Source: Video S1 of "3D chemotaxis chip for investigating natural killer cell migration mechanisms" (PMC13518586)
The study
The authors fill the observation channel of a microfluidic chemotaxis slide with a synthetic PEG hydrogel, put primary human natural killer (NK) cells from healthy donors in one side reservoir and medium with or without the chemokine CXCL11 in the other, and test how matrix composition and inhibitors affect NK cell migration.

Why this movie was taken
It is cited as an example of the projected time-lapse images and of cell tracking. Cells in the channel were imaged on day 5 at 37 °C with a 10x objective; z-stacks (10-25 µm) were projected to 2D. The frames are greyscale with no fluorescent colour. The condition is not labelled; the text suggests a degradable, adhesive gel with CXCL11, but this and the gradient direction are unsure. The small dots and "1" labels in the last frame look like software counting or tracking marks, not cell structures. The clock runs 0 to 73.2 min over 62 frames (about 1.2 min each; the methods say 2 min). Scale bar 100 µm.

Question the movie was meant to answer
What do individual NK cells in the hydrogel do over time, in position and shape, and can each be followed?

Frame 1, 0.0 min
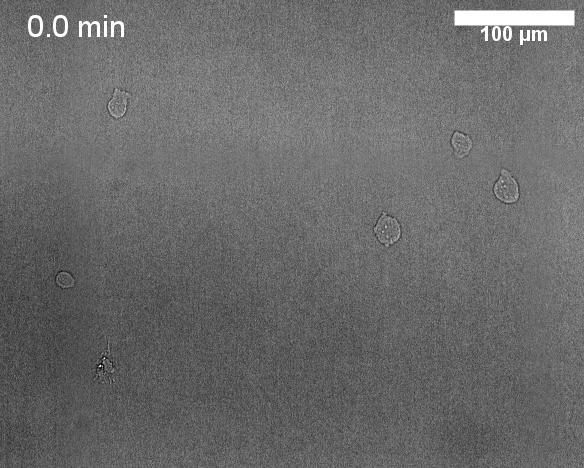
Primary human NK cells, lymphocytes that must crawl through tissue to reach infected or tumour cells, are here suspended in a PEG hydrogel standing in for extracellular matrix. In other 3D work, NK cells and T cells move largely in an amoeboid, integrin-independent way (PMC6650390): actin polymerisation pushes out a front, myosin II contracts the rear, and the cell squeezes its stiff nucleus through gaps. Adhesive ligands can add grip, and where the mesh is tighter than the cell, a degradable gel can be opened by proteases. CXCL11 acts through CXCR3, which can bias where the front forms. The experiment asks whether single cells displace, reshape and stay traceable.

At the start the six objects, probably all cells or cell remains, are sparse, so each should be followable, although the two right-hand cells lie only about 55 µm apart, close enough that they might influence one another. Several cells are already asymmetric: one of the three clustered cells tapers to a blunt tip, its neighbours have small projections, and the upper cell has a ragged end opposite a smooth, rounded one. A still cannot say which end leads. The larger bodies span about 20-28 µm, big for NK cells, perhaps reflecting activation and spreading. One small cell, about 15 µm, is smooth and round, apparently unpolarised. The granular, spiky object below it is probably a dying cell or debris.

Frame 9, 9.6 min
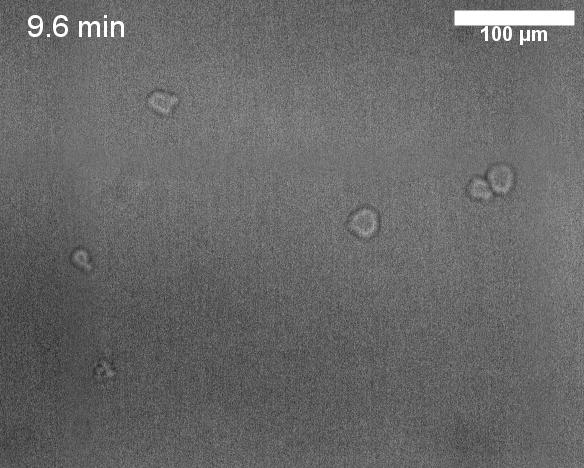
Five cells prove to be actively migrating, reshaping from frame to frame as expected of amoeboid crawling, where actin-driven protrusions form and retract within minutes. The granular object stays put, so this is not stage drift or gel flow, and its immobility fits a dead cell or debris. The upper cell advances about 40 µm net and the smaller right-hand cell nearly 50 µm, roughly 4 and 5 µm/min. The central and small left cells cover about 20 µm. Human NK cells in collagen average about 3 µm/min (PMC6650390), so these are ordinary speeds. At such speeds the cells probably squeeze through existing or easily deformed spaces rather than digesting every step.

The smaller right-hand cell travels to its larger neighbour and the two outlines meet at about 6 min, remaining side by side at 9.6 min. The projection cannot prove contact, and the approach could be chance. The small left cell, round and apparently unpolarised at the start, becomes notched and lobed as it moves. Headings differ between cells, so no common chemotactic bias shows yet. Fading granules and spikes reflect defocus.

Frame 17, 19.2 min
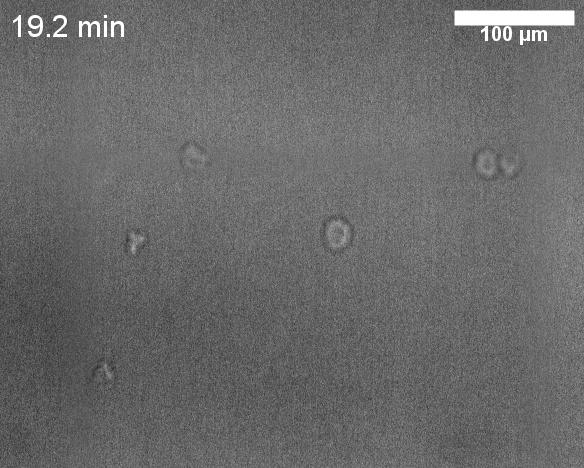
The small cell of the right-hand pair does not stop at its neighbour but crawls around it. It passes from one flank beneath the larger cell by 10.8 min to the opposite flank by 13.2 min, and stays beside it to 19.2 min, when the outlines look just separable. The larger cell reshapes too, becoming indented at 10.8 min and tapered away from its partner at 18 min. Such persistence suggests loose adhesion, perhaps integrin LFA-1 binding ICAM-1 as in other like-with-like leukocyte contacts (PMC10886500), but a shared gel cavity or overlap in depth could look similar.

The small left cell covers about 50 µm net in this interval, more than double its earlier distance. It turns sharply around 17 min, from a sideways course to an upward one, while cycling through lobed, spindle and branched shapes, as expected if a new actin-rich front replaces the old one. The upper cell also turns: it had been moving sideways and from about 12 min heads down and to the right, still at about 5 µm/min. The rounder central cell drifts at half that. Headings still diverge and change within single cells, so no shared gradient response is evident. Fading of the upper cell and the pair probably reflects movement in depth.

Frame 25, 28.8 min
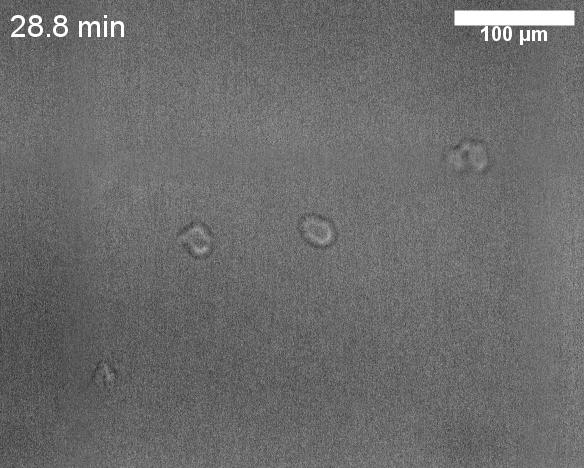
A second pair of NK cells now meets. The small left cell turns from local reshaping to a run of about 50 µm in 6 min, while the upper cell descends at about 9 µm/min, nearly double its earlier pace, and they touch at 24-25 min. From 26.4 min they share one notched outline that continues broadly on the upper cell's course. That outline covers about 1.4 times the area the upper cell had alone, so the small cell probably clings to, or partly lies above or below, its partner; fusion is unlikely. Two meetings among five sparse cells could be chance, but also fit attraction by secreted chemokines (a guess).

The right-hand pair turns about half a circle around itself while shifting some 20 µm. Sustained contact through this movement favours adhesion over chance overlap in depth, though which partner is which becomes uncertain.

The round central cell pushes out a corner at 22.8 min, indents at 25.2 min, then becomes oval, moving only about 2 µm/min. Opposed headings before contact still argue against one dominant gradient cue. Merged outlines now limit individual tracking.

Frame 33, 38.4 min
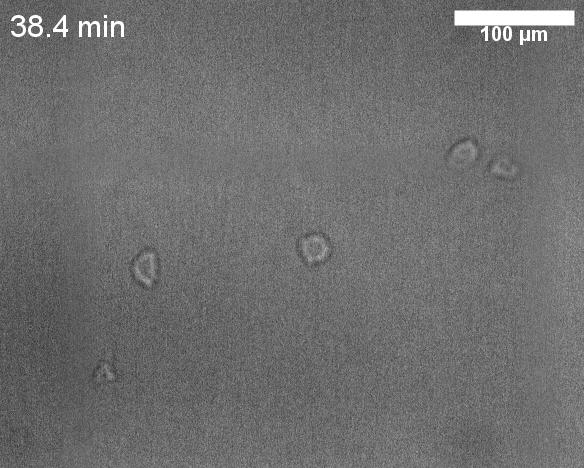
The right-hand NK pair separates after roughly half an hour together. From about 32 min the smaller partner, probably the original small cell, slides along the larger one and crawls off at about 5 µm/min, opening a first gap by 34.8 min and a clear one by 38.4 min, while the larger cell shifts only about 7 µm. Two intact outlines rule out fusion here and fit a reversible, adhesion-like contact. Neither cell shows obvious damage, but this contrast cannot show whether they signalled.

The left-hand outline travels about 45 µm, fastest around 30-32 min at 8-9 µm/min. A tapered tip and later a narrow protrusion point along its path, consistent with an actin-driven front. It then appears cleft, curved, and finally a smooth half-moon. No second cell has emerged, but the outline keeps roughly 1.4 times the area of the upper cell before contact, so both cells probably still travel together, overlapping. A single cell that has spread or gone slightly out of focus, with its partner lost in depth, is the alternative.

The central cell moves about 14 µm by 32 min, then stalls despite extending corners, probably because these protrusions lack grip or a passable gap.

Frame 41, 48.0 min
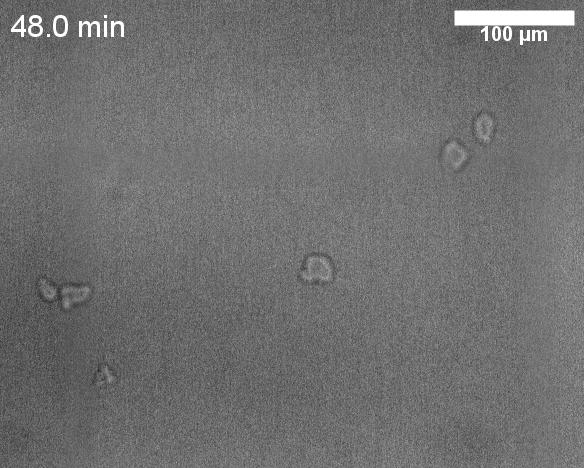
The left-hand outline resolves into two NK cells, as expected if the partners had been travelling together. One cleft outline at 39.6 min becomes a small and a larger body by 42 min, matching the small and upper cells in size. Re-entry from another depth remains possible; division cannot be excluded but is less likely. The small cell runs ahead at about 10 µm/min until 46.8 min. The larger follows on a similar heading through lobed, rounded and branched shapes, and nearly touches it again at 48 min. Adhesion, attraction or a shared path of looser gel could each explain this.

The right-hand separation also proves temporary: the smaller cell arcs around its nearly stationary neighbour, almost touches it at 45.6-46.8 min, then leaves a narrow gap. Repeated return makes chance meetings less convincing, but does not identify a signal.

The central cell resumes slow movement, about 18 µm net, cycling through corners, a wedge, a bean shape and side lobes. Its protrusions now accompany displacement, so its stall was reversible.

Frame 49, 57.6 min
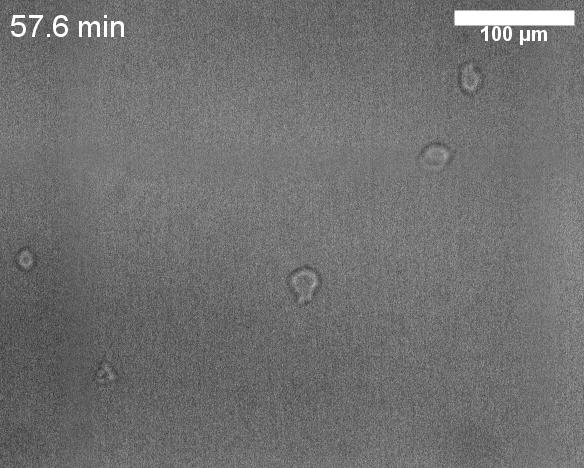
Both NK pairs break up, showing that these contacts are reversible. The left-hand cells merge into one outline at 49.2 min and are two touching bodies by 51.6 min, when the larger cell passes its partner; a gap opens by 52.8 min. The larger cell had been moving at about 10 µm/min and makes one quick step, near 15 µm/min, as they part. It then leaves the field between 54 and 56.4 min. A wider movie of the same channel shows it still moving there at about 8-11 µm/min, so its track ends by exit, not death, and the quick step was not a lasting change of pace. The smaller cell does not follow but rounds up and moves at only about 3 µm/min. This weakens attraction or a shared loose path as a lasting link; size alone carries the identities through the merge.

The upper cell of the right-hand pair crawls away at roughly 4-5 µm/min, while its neighbour creeps about 15 µm, so their spacing doubles.

The central cell extends lobes, then a narrow process, broadly toward its travel, with its smooth, round end trailing, so the irregular end is probably its actin-rich front. For once all five cells share a leftward component, but one short interval cannot establish chemotaxis.

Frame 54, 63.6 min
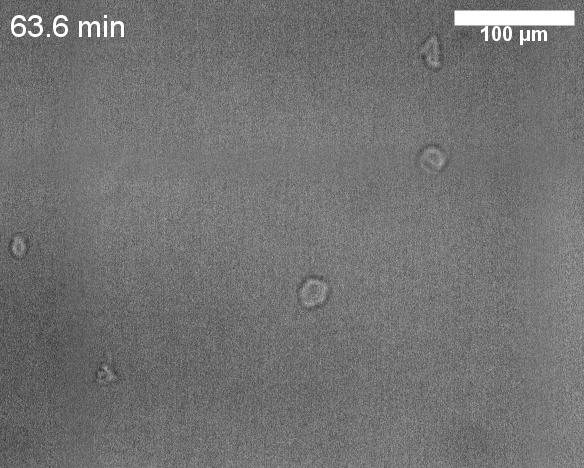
The four NK cells still in view now behave independently, each at its own stage of a move-and-pause cycle; human NK cells in collagen likewise alternate arrest, random movement and directed runs (PMC6650390). The former upper partner of the right-hand pair is fastest, travelling about 38 µm at 6-7 µm/min. It is notched, then wedge-shaped, then drawn out to a tip pointing down and left at 62.4 min. By 63.6 min a tip points up instead, suggesting that one protrusion lost out to a new one, probably through rapid actin turnover. Its neighbour stays nearly round and shifts only about 5 µm, so this pair drifts further apart.

The central cell retracts its downward process, extends a notched lobe to the right at 60 min, puts out a short downward process again at 62.4 min, and ends rounded about 10 µm down and to the right. Its reversal breaks the leftward component I noted as shared, further weakening a common chemotactic bias. The small left cell regains an oval shape but creeps at only about 2 µm/min. The immobile granular object again rules out drift.

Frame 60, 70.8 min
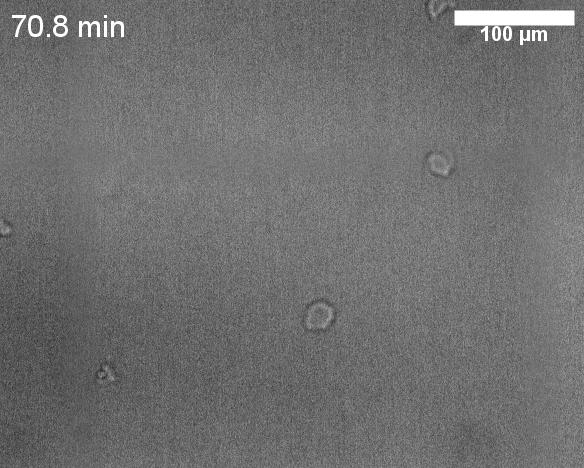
The NK cells keep migrating independently. The central cell shows how loosely a protrusion predicts its path. It becomes three-lobed at 64.8 min, then concentrates its outgrowth into one small point to the right at 67.2 min. That point is lost by 68.4 min and the cell turns down and left, tapering that way at 69.6 min before rounding again. It gains about 20 µm net. Probably several actin-driven fronts compete, and one that finds no grip or passable gap collapses.

In the uppermost cell the upward tip seen at 63.6 min does foretell its course: it travels about 40 µm that way at nearly 6 µm/min and begins to leave the field. The small left cell creeps on at 2-3 µm/min and is also crossing the edge, so both tracks are being cut off by exit. The remaining right-hand cell reshapes but shifts only about 8 µm. Upward, downward and leftward headings together again show no common chemotactic bias.

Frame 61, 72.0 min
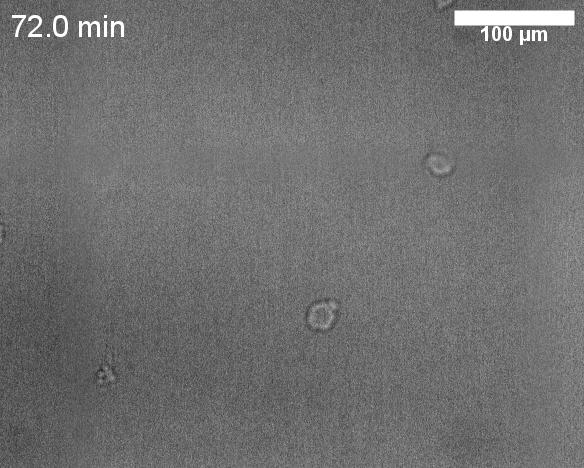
The central NK cell starts a new protrusion within 1.2 min, while its body shifts only about 2 µm. A rounded knob roughly 5 µm wide appears on its upper right, a side that was smooth at 70.8 min and lies opposite its recent down-left heading. Its compact shape could be a bleb, where pressure from myosin-driven contraction pushes membrane off the cortex, or a young actin-driven lobe. Unlabelled contrast cannot separate these. Earlier protrusions often collapsed, so this one does not yet predict a turn.

The remaining right-hand cell loses its lower-right corner and becomes a smooth oval without moving, so it is still reshaping while paused. The uppermost cell continues up and out, its last visible end advancing about 8-9 µm, and the small left cell shows only a sliver. Part of either change may be rear retraction, since the fronts lie outside the field. Soon only two motile cells will be trackable.

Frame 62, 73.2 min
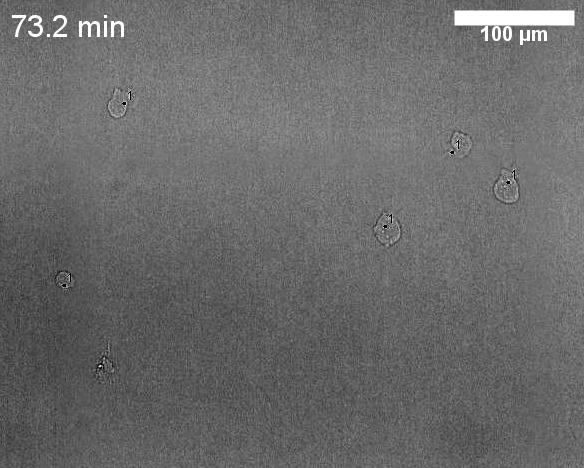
This last step shows no new NK cell behaviour: it is the starting image again, with the cells in the same positions and shapes as at 0 min, now carrying tracking marks. Taken literally, the central cell would have moved about 90 µm in 1.2 min, roughly five times the fastest crawl seen here, while cells that had left the field returned together to their starting places. Coordinated amoeboid migration could not do that, so the fate of the knob seen at 72.0 min stays unknown.

Read as a starting reference, the frame shows what the migration achieved. The central cell ended about 90 µm down and to the left after 72 min, only about 1.2 µm/min net although it crawled at up to about 3 µm/min along its path, because pauses and turns wasted much of its movement. The granular body stayed in place, so the cells moved themselves. All five cells migrated, but merged outlines and exits limited their tracks, and no common chemotactic bias or molecular mechanism can be established from them.

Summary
NK cells in this hydrogel appear to migrate in an amoeboid way: they reshape within minutes, move in bursts and pause. In other work, actin drives the front and myosin II contracts the rear; neither was labelled here. Five cells migrated while a granular object, probably dead cell or debris, stayed put, excluding drift. From 0 to 20 min the cells crawled at about 2-5 µm/min on diverging headings. The right-hand pair met at about 6 min, circled while in apparent contact, parted from 34.8 min, nearly touched again at 45.6-46.8 min, then drifted apart. The left-hand pair met at 24-25 min, travelled about 75 µm under one outline, and resolved by 42 min. They merged again at 49.2 min and parted by 52.8 min; the larger left the field by 56.4 min, still moving. The central cell paused, turned and resumed, ending about 90 µm from its start. Two more cells were leaving at 70.8-72 min. The 73.2 min frame is the marked starting image, not a new time point.

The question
The movie answers it partly. Position and shape are clear: every NK cell displaces itself and cycles through rounded, lobed and tapered forms, as comparing 0, 28.8, 48 and 70.8 min shows. The central cell can be followed from 0 to 72 min. The other tracks are less secure: the left-hand pair shares one outline from about 26.4 to 40.8 min and again at 49-50 min, and partner identity in the right-hand pair becomes uncertain around 28.8 min. Exits cut off three tracks. The marks at 73.2 min pick out five cells and omit the granular object, agreeing with my count of motile cells. Rates use the clock in the frames; a wider movie of the same field carries an acquisition stamp spanning only about 33 min for the same 60 intervals, so true speeds could be about twice as high. That wider movie shows crowded cells, probably the loaded NK cells, in a reservoir below this field. Along the axis away from it, the central cell ends about 73 µm nearer the crowded side, while one right-hand cell leaves the opposite way. Chemotaxis is therefore not seen in these few tracks, and cannot be excluded, because the condition and gradient are not labelled.

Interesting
1. NK cells form long, reversible contacts with one another, and one pair travelled together for about 14 min. These could reflect LFA-1/ICAM-1 adhesion, known between leukocytes (PMC10886500), secreted attractants or a shared gel cavity. I am fairly confident of the close association and unsure of its cause. Test: label cells in two colours, image in 3D, block LFA-1, and compare contact durations with simulated random encounters.

2. Protrusions predict direction unreliably. The central cell lost a rightward point at 68.4 min and turned down-left, whereas the uppermost cell followed its tip after 63.6 min. Competing fronts may probe for grip or passable gaps. I am confident of the shape changes, not the mechanism. Test: image an F-actin reporter with fluorescently labelled gel, varying adhesive ligand and mesh.

3. One NK cell made a single quick step, near 15 µm/min, as it passed its partner at 51.6-52.8 min. Outside this field it then continued at about 8-11 µm/min, close to its earlier 10, so any boost from contact was brief. It could be a rear released from adhesion, a looser gap, or ordinary variation. Confidence is low. Test: measure speed before and after many contacts at shorter intervals, with bead-mapped gel deformation and myosin II or protease inhibitors.

